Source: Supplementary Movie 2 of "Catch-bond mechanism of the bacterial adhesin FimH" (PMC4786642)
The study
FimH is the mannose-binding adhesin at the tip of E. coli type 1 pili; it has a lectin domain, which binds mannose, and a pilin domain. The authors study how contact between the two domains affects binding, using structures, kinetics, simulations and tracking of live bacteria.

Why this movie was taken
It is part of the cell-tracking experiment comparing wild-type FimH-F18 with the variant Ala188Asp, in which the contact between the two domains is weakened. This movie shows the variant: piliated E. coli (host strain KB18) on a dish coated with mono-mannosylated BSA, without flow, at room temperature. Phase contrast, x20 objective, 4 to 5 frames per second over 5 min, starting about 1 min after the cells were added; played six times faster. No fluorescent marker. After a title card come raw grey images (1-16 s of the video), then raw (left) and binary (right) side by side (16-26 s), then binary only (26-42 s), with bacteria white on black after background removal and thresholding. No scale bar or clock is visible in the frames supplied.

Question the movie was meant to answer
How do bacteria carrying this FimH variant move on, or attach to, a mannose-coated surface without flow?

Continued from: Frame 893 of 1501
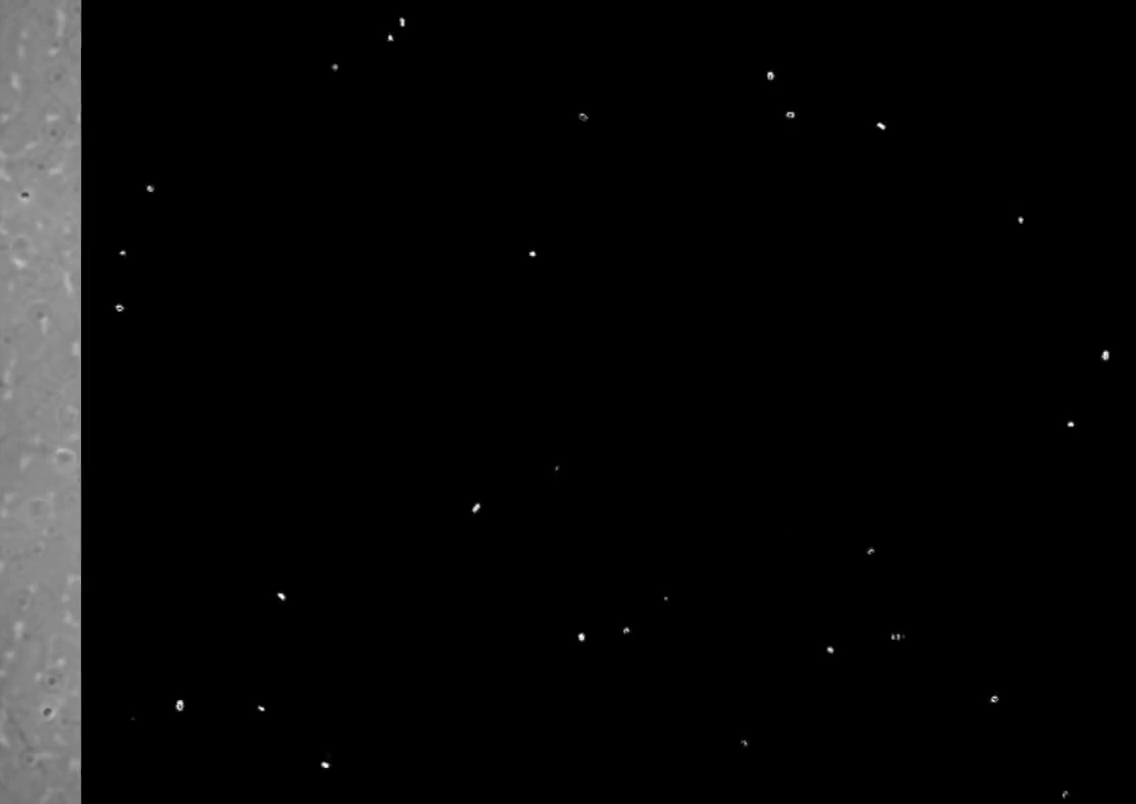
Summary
FimH at each pilus tip binds mannose. Its domain contact normally speeds release, and Ala188Asp weakens that contact, so bonds should last longer without flow; in other work, disrupting this contact favours the tight-binding form (PMC8064603). After the title card (frame 105), raw frames 405–652 show E. coli divided between a few held cells and many moving ones. Of about 25–30 sharp cells at frame 505, roughly five stay at the same sites to frame 649, about 30–35 s later if each file frame is one recorded image. At least three remain at frame 753, 50–60 s after 505. Other cells are captured (lower left near 526, left of centre near 610, right edge near 620) and some are lost (near 565, 780 and 805).

The thresholded images are a replay, lagging the raw ones by 249 file frames (50–60 s), so those at 753 and 893 repeat raw frames 504 and 644. After about frame 900 they extend the record beyond the raw view: at least five cells stay within a body length from 907 to 1462, nearly two minutes or more.

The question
Largely answered. Without flow, FimH-Ala188Asp cells behave in at least three ways. Some stay fixed for tens of seconds to minutes, some turn or wobble around one site (406–565, 739–802), and many move away, some by swimming. Capture and loss both occur. In the thresholded record, 8–15 of 30–37 detected cells keep to one site for most of a 36–45 s window, and the number rises with time, so binding slowly accumulates.

Supplementary Movie 1, the matching FimH-F18 recording, is the useful comparison. There only 0–2 of about 64–77 cells pass the same test, none stays for the whole later record, and many creep about a body length in 5 s. The contrast supports the weakened domain contact as the reason cells hold in still fluid, although it rests on one field per strain, and cell density differs. Without mannose-blocked cells, nonspecific sticking is not excluded. Single-bond lifetimes are hidden, since several pili may share each hold.

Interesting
First, only about a fifth of the sharp cells stayed from 505 to 649, while others came close and left. Cells may differ in pilus number, or FimH tips may rarely meet mannose correctly. The cause is uncertain; labelling pili and relating their number to residence time would test it.

Second, holding seems to tighten and loosen in steps. One cell stops, swings, then locks at one angle (607–622); it later turns again and leaves (763–790). Another rod keeps one angle from 405 to about 735, pivots for over 10 s, then vanishes (808). More pili binding, then fewer, would explain this. I am fairly sure of the sequence in these two cells and less sure of its cause. Adding soluble mannose at high magnification would test whether rigid cells pass through pivoting before release.

Third, the free cells keep their direction between steps more than diffusion would, and one lingering cell runs more than ten body lengths in about 3 s (619–634). Flagella might bring cells to the surface and also pull on their bonds, supplying force without flow. This is speculative; non-motile mutants with the same FimH would show whether capture and release change.

